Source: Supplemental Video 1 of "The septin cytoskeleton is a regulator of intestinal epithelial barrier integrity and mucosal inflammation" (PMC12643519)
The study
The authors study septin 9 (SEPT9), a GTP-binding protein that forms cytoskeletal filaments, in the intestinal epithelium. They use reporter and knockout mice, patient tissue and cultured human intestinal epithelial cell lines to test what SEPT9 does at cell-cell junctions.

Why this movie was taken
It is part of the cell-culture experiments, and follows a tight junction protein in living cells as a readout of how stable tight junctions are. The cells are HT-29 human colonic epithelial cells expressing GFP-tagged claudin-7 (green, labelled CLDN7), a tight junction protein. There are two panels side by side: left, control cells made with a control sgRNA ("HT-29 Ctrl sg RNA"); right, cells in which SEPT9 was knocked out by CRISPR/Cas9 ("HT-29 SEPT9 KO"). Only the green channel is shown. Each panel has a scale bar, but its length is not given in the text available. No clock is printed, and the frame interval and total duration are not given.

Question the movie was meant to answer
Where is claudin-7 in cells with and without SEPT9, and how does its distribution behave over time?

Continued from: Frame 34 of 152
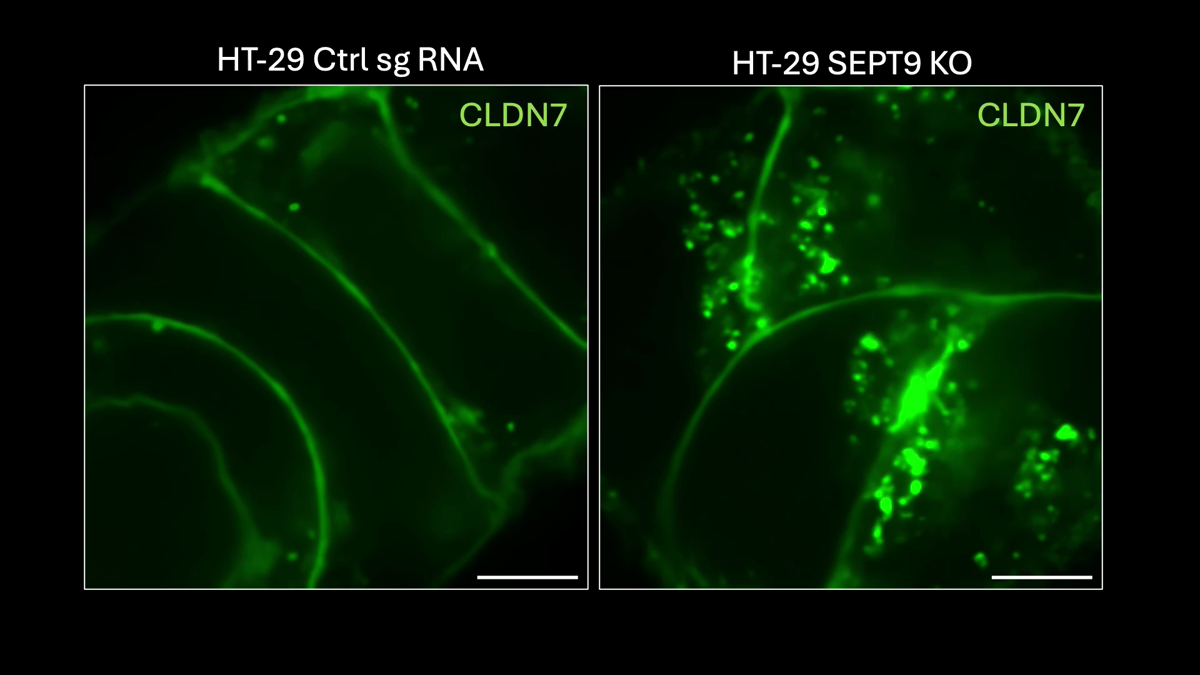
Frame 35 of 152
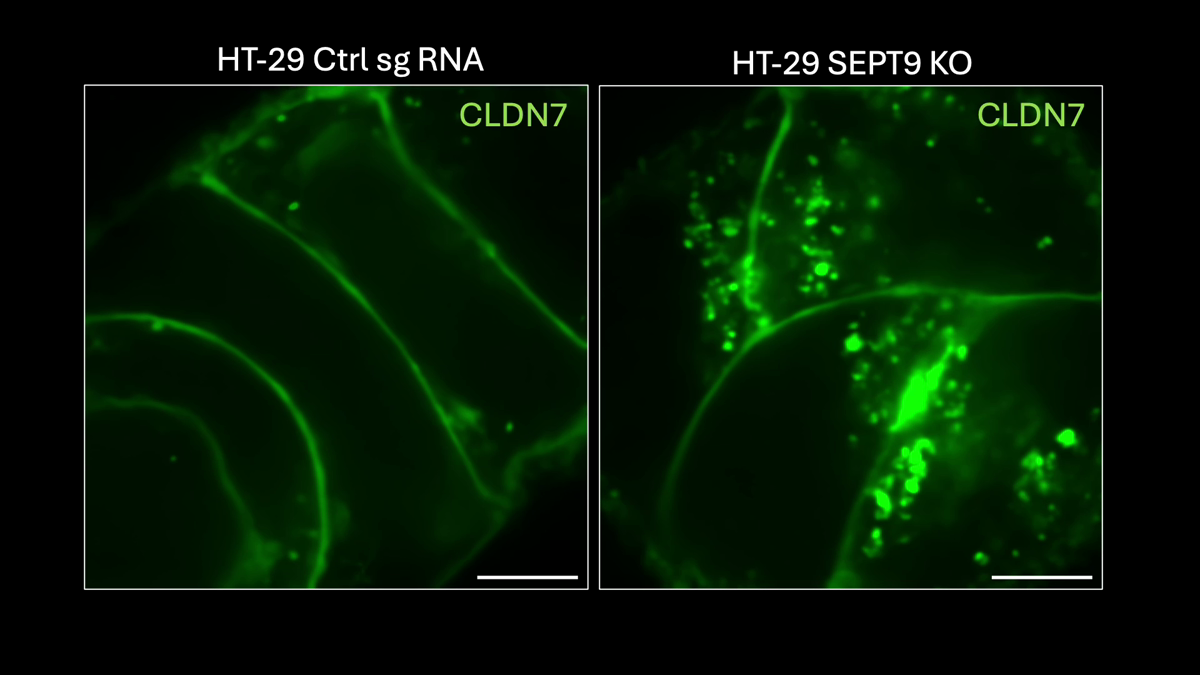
The SEPT9-knockout cells lose the straight process against the dense mass within one acquired step, but an elongated, curved body now lies near where its far end was, apart from the mass, with separate puncta around it. A stable fold of lateral membrane would not be expected to change so quickly. A short-lived tubule that came free and bent is now more likely, though vesicles lining up anew, or a different carrier coming into focus, remain possible.

The wedge beside the upper contact is replaced by a round body with small puncta around it, as if touching vesicles had separated or a stretched endosome had relaxed once pulling forces eased. Below the mass, vesicles regroup into a curved, tightly packed chain. In the upper cell, a pair of bright puncta appears in a stretch of cytoplasm that had been empty, far from the main cluster. It may have travelled there, which would mean confinement is not absolute, or simply risen into focus.

The dense mass and borders persist without matching gain or loss, and the control junctions stay continuous.

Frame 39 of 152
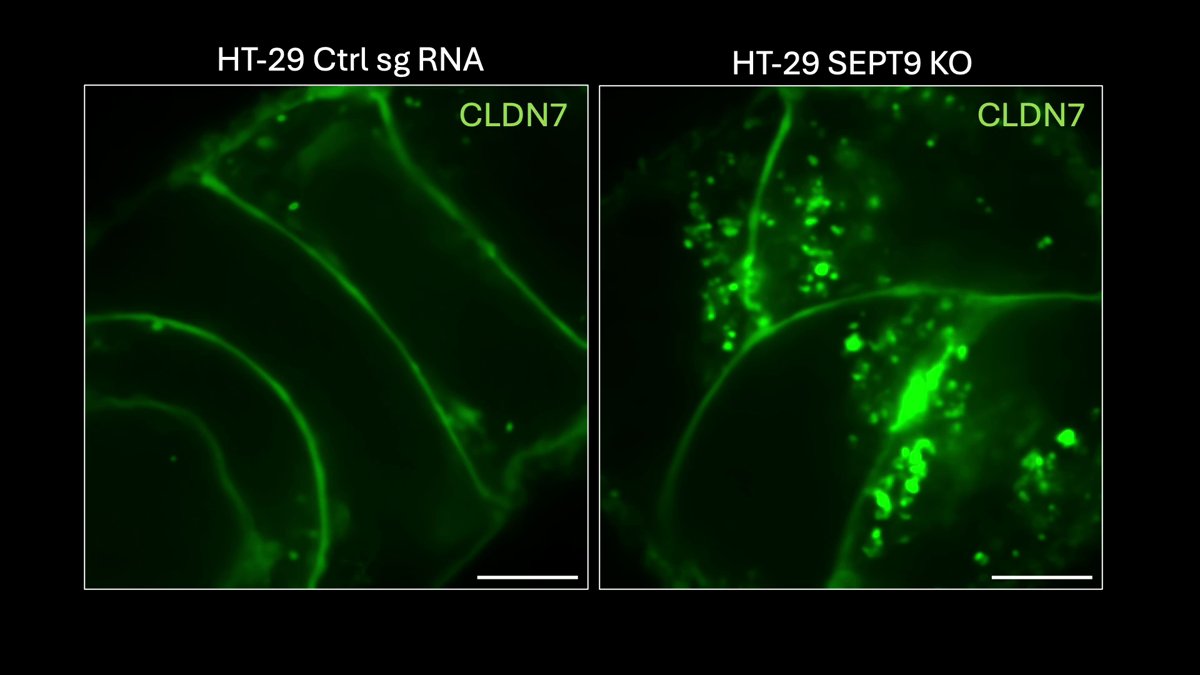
Neither the control nor the SEPT9-knockout cells visibly redistribute claudin-7 over this interval. In the knockout cells, the curved chain below the dense mass, the round body with its surrounding puncta beside the upper contact, and the isolated pair in the upper cell all keep their places. Since even the small, usually mobile vesicles stop together, this is most likely one acquired image held over several frames, not a pause in transport.

The interval therefore cannot show whether the isolated pair is travelling or merely came into focus, or whether the curved body beside the mass came from the lost process. The control junctions are equally unchanged, but for the same reason this adds nothing to the evidence that their claudin-7 is stably retained.

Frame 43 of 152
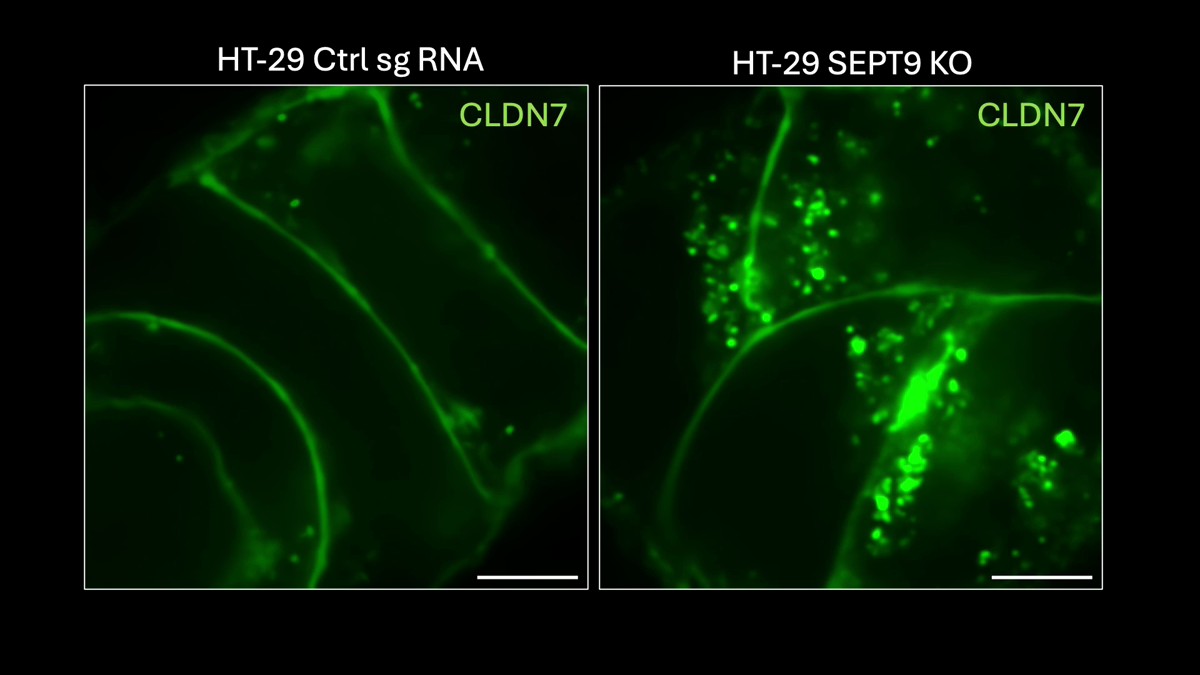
The SEPT9-knockout cells keep rearranging claudin-7 vesicles in place, again in one acquired step. Below the dense mass, the curved chain comes apart, leaving a separate round body at its head, which supports reversible crowding or a flexible tubule over stable fusion. Along the mass's flank, a distinct oval body appears among scattered puncta; clustering, fusion or a focal shift could each produce it.

The isolated pair in the upper cell is gone, with no clear counterpart nearby. Having been seen in only one acquired image, it probably crossed the focal plane or moved quickly, so it is weak evidence for long-range travel.

At the foot of the upper contact, the round vesicle that had rested on the curved border since frame 26 now separates from it and sits nearer the end of the upper contact. This is a vesicle moving away from a border, at least within the focal plane. Whether it had formed from that border or only docked there is unknown, and the border line shows no matching loss, so it is not proof of uptake.

The control cells show small shifts of sparse puncta beside one curved border, while their junctions stay continuous.

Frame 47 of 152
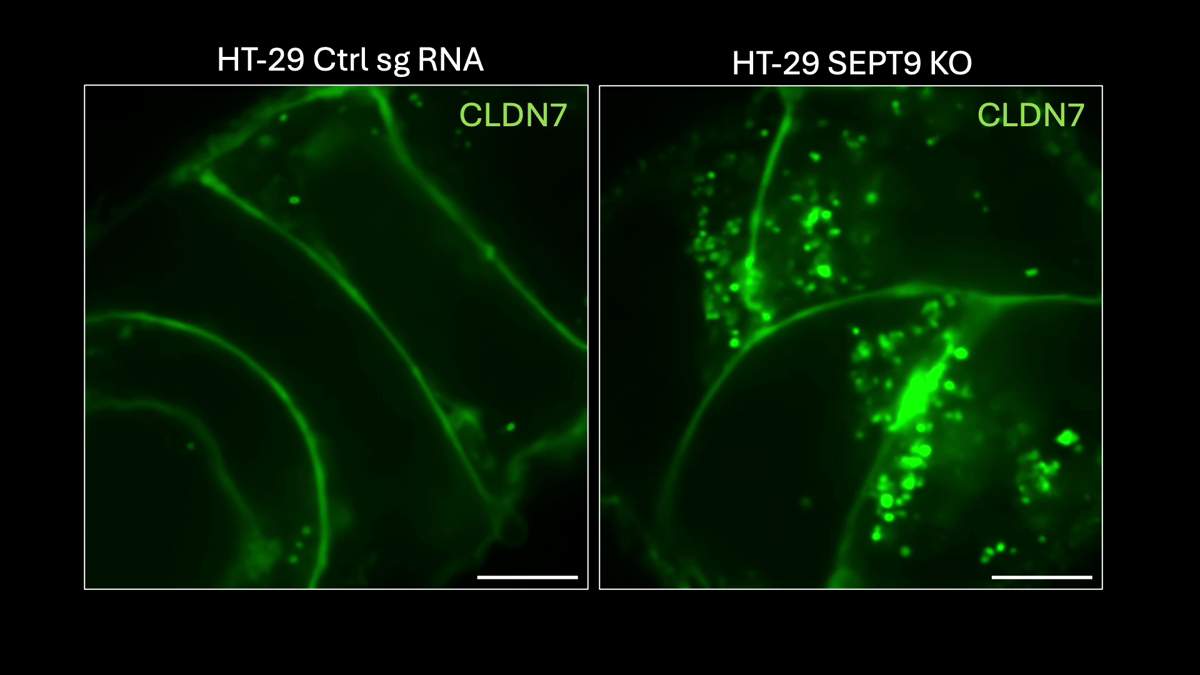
The SEPT9-knockout cells again have claudin-7 outside the main vesicle clusters: in one acquired step, a single elongated body appears in the upper cell, close to the border it shares with the cells below. This is the second bright isolated carrier seen there, so occasional excursions through that cytoplasm become more plausible, but entry into focus explains it equally well and it is not seen reaching the border.

On one flank of the dense mass, the bright round body gives way to dimmer puncta, consistent with separation or loss of focus. Below the mass, the chain resolves into a column of round bodies, again favouring crowded, separate vesicles.

Between the mass and the three-cell corner, the smooth, faint wedge of claudin-7 that has been there since the first frame is now easier to see because fewer vesicles overlie it. It is probably a tilted stretch of lateral membrane. Its constancy supports the mass lying on or against such membrane, without showing whether the mass is folded membrane or packed vesicles.

The control cells show a faint loop of membrane at one cell corner and small puncta shifts beside continuous junctions.

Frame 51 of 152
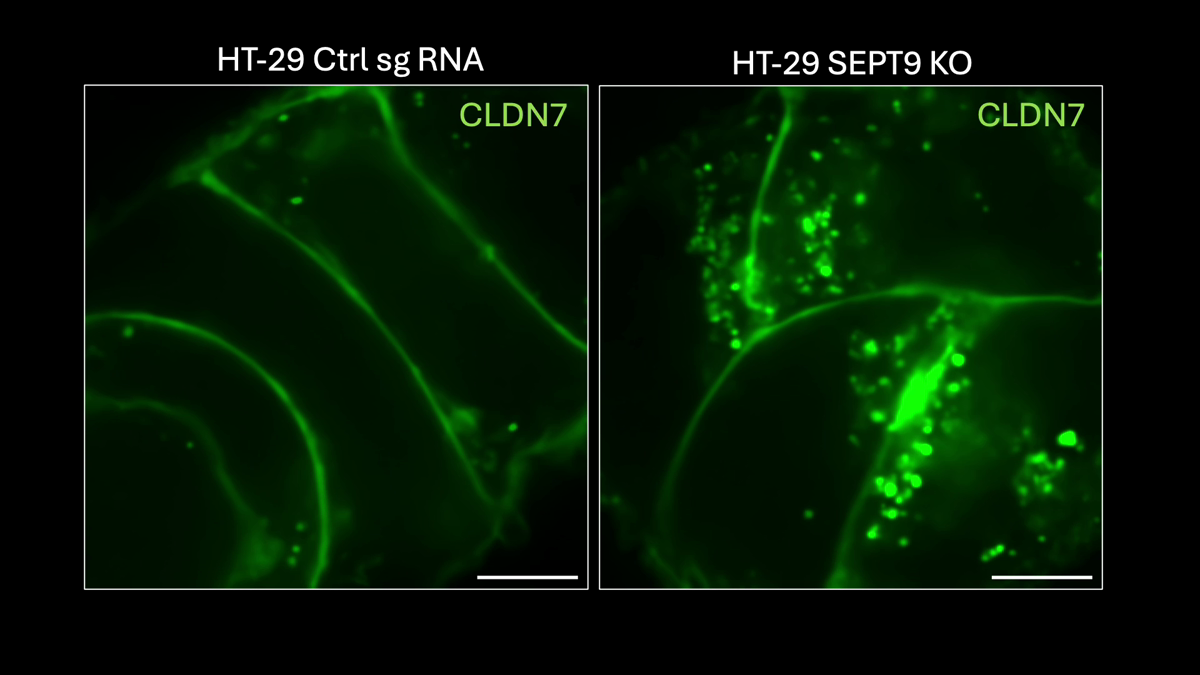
The SEPT9-knockout cells again keep some claudin-7 bodies in long-lived positions while smaller carriers turn over around them, all in one acquired step. The rounded body at the upper end of the dense mass slips only slightly along its flank. Having stayed there through many rearrangements, it is probably tethered to the mass or adjoining membrane, though contact is not proof of exchange.

The lone elongated carrier in the upper cell is gone, without visible arrival at the nearby border. Like the earlier pair, it appeared in just one acquired image, so rapid transport or a brief crossing of the focal plane both fit. On the mass's other flank, a brighter body now sits among dimmer puncta, as if vesicles had gathered or fused, or it had come into focus. Below the mass, the column loosens into separate round bodies, again showing reversible crowding.

The borders show no matching gain or loss. In the control cells, one punctum beneath the curved junction becomes clearer, while the junctions remain continuous.

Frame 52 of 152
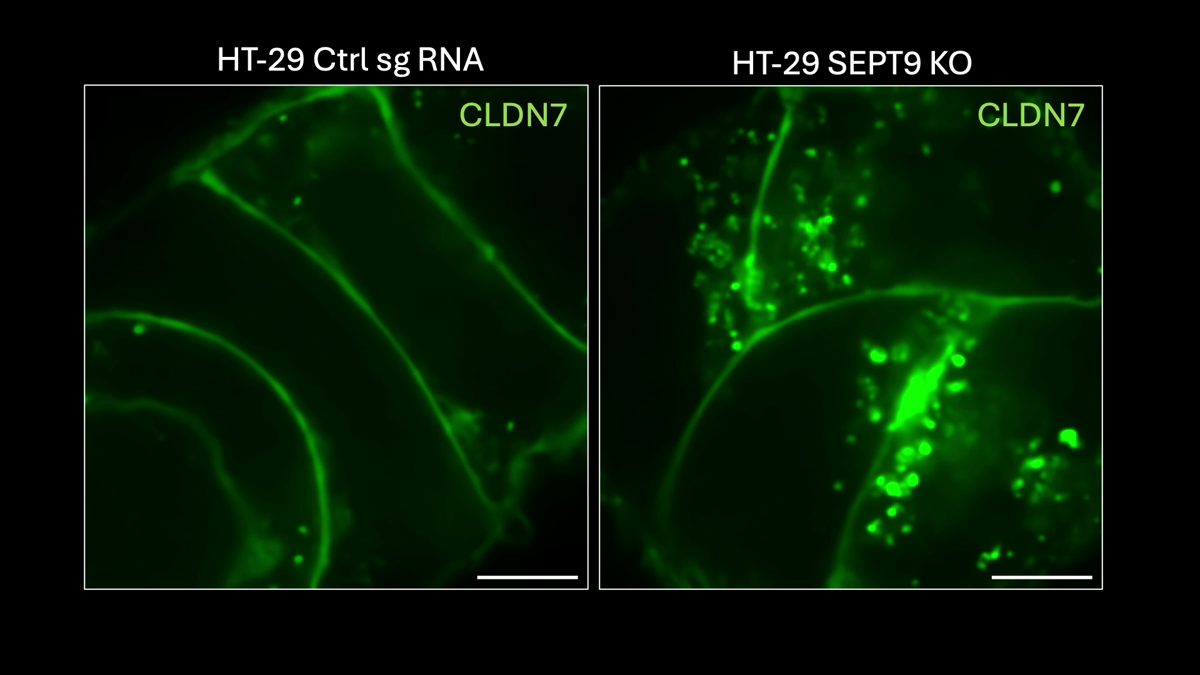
The SEPT9-knockout cells again show a firmly held claudin-7 compartment among mobile ones. The rounded body at the upper end of the dense mass does not move in this acquired step, strengthening the case for tethering, while its neighbour keeps its place but stretches sideways, as a flexible endosome pulled by motors, or two touching vesicles, might.

On the mass's other flank, the bright body becomes larger and two-lobed beside a dim round companion, consistent with vesicles docking or beginning to fuse, or with a focal shift. The bulky body further into that cell gains a small side lobe, which could be a bud or a docked vesicle. Beside the upper contact, separate puncta draw into a branched cluster.

A third isolated carrier appears in the upper cell, its origin unseen. The borders show no matching gain or loss. In the control cells, the punctum beneath the curved junction shifts slightly along it, and the junctions remain continuous.

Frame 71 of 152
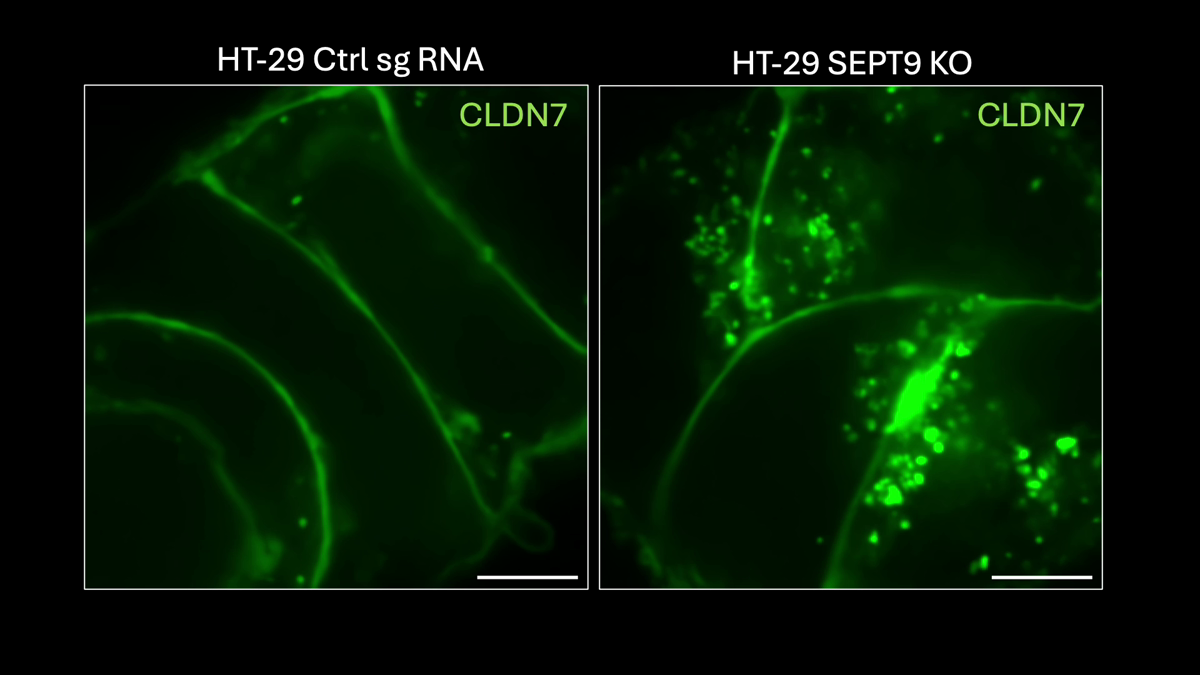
The SEPT9-knockout cells rearrange their claudin-7 vesicles over several acquired steps without clearing them. Below the dense mass, separate vesicles gather into a large, bright body that then resolves into two, so this was probably docking or crowding, not stable fusion. On the mass's flank, the two-lobed body gives way to smaller, dimmer puncta, consistent with dispersal or loss of focus. The rounded body at the mass's upper end only edges closer to the tip, still fitting a tether.

The isolated carrier in the upper cell stays put through several images and then shifts slightly, so such carriers can linger there and are not always fleeting, as the earlier ones suggested.

The control cells also remodel: a claudin-7-bearing membrane loop enlarges at one cell corner, perhaps a bleb or fold, and a straight border appears doubled along a short stretch, perhaps where it tilts or its two membranes part. Their claudin-7 nevertheless remains membrane-associated, with no comparable vesicle build-up.

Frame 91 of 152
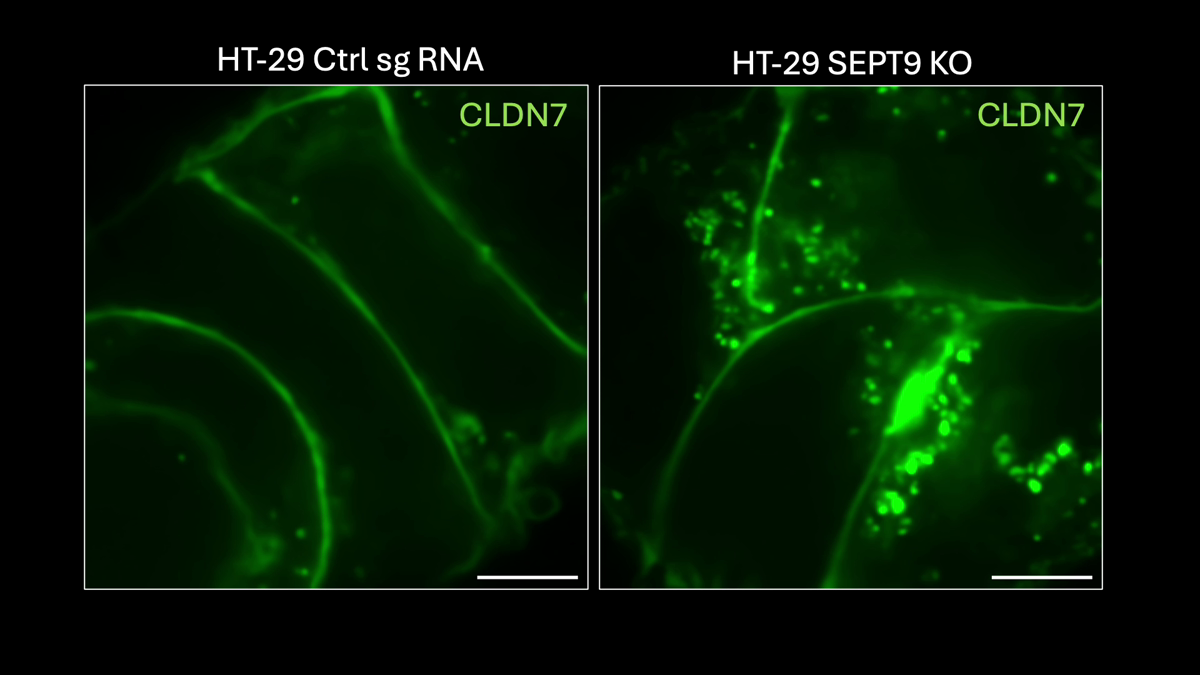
The SEPT9-knockout cells redistribute claudin-7 vesicles among local sites without draining the pool. Over successive acquired steps, separate round bodies come to line one flank of the dense mass, where there were few at the start, and this arrangement persists while its members change places. That could reflect movement along microtubules or cortical actin parallel to the contact, though new uptake from the mass would look similar. Further into that cell, vesicles first crowd around a bright body and then open into a curved chain, while the bulky body at its end stays nearly fixed. Beside the upper contact, a bright cluster gives way to scattered smaller puncta, through dispersal or loss of focus.

The mass itself is enlarging: its bright core now covers about a quarter more area than at frame 1. Added membrane or captured vesicles would do this, as would a growing tilt. The border lines show no matching loss.

In the control cells, the two lines of the doubled border draw together, but that stretch stays thicker than the border on either side, so it has not recovered its earlier form. The corner loop rounds up into a smaller ring and slides along the outer membrane. The innermost border is fading and broadening while its neighbour stays bright, which suggests tilt or focus more than bleaching.

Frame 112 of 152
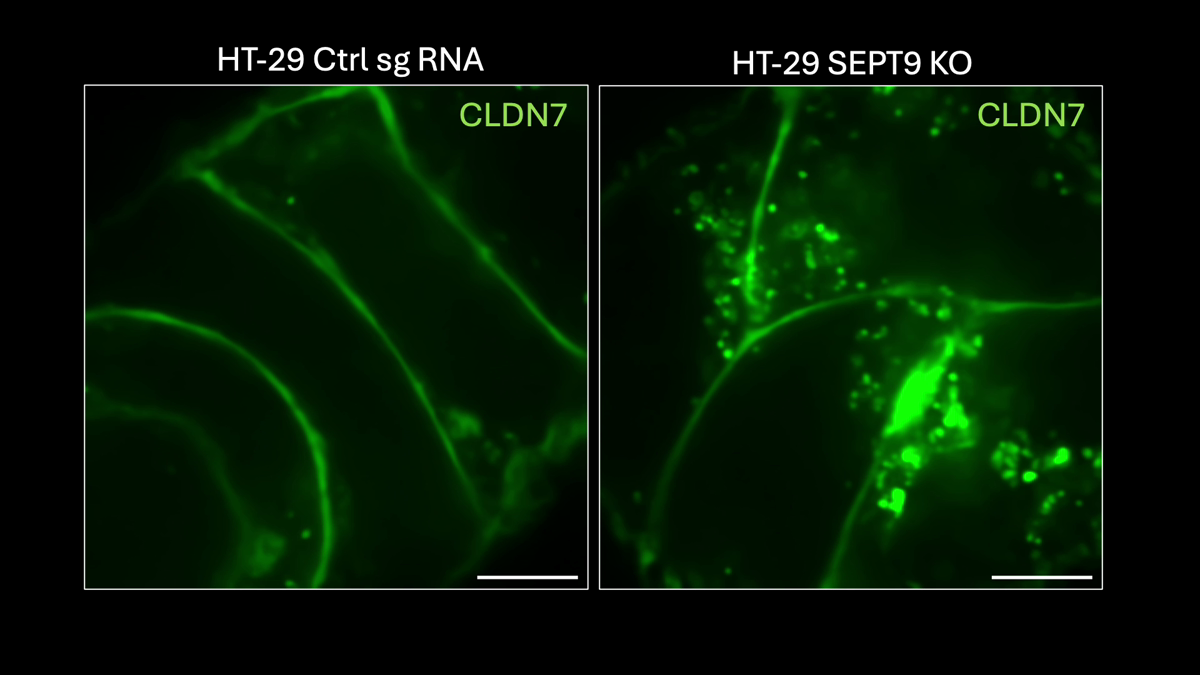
The SEPT9-knockout cells keep regrouping claudin-7 vesicles around lasting local sites. On the dense mass's flank, the row of separate bodies gathers into one bright body, which by the end is an angular cluster with a narrow upward extension and a hazy skirt. Crowding, tethering or early fusion would fit, and earlier clusters came apart again. Further into that cell, the open chain closes early into a ring-like cluster that then persists, perhaps vesicles docked around an unlabelled organelle.

Dim, hollow vesicles appear between the mass and the overlying border, then give way to small puncta close to that border. This could be approach, departure or a focal change; delivery is not shown. A thin process beside the mass appears only briefly, again compatible with a transient tubule. The mass persists, slightly larger again, and the borders show no matching gain or loss.

In the control cells, the corner ring blurs into the outer membrane and fades. The border stretch that had doubled stays thickened, at nearly twice its starting width, so this is a lasting local change: claudin-7 may line a tilted contact or two partly separated membranes there. The other borders stay lined, the innermost one faintly, without comparable vesicle accumulation.

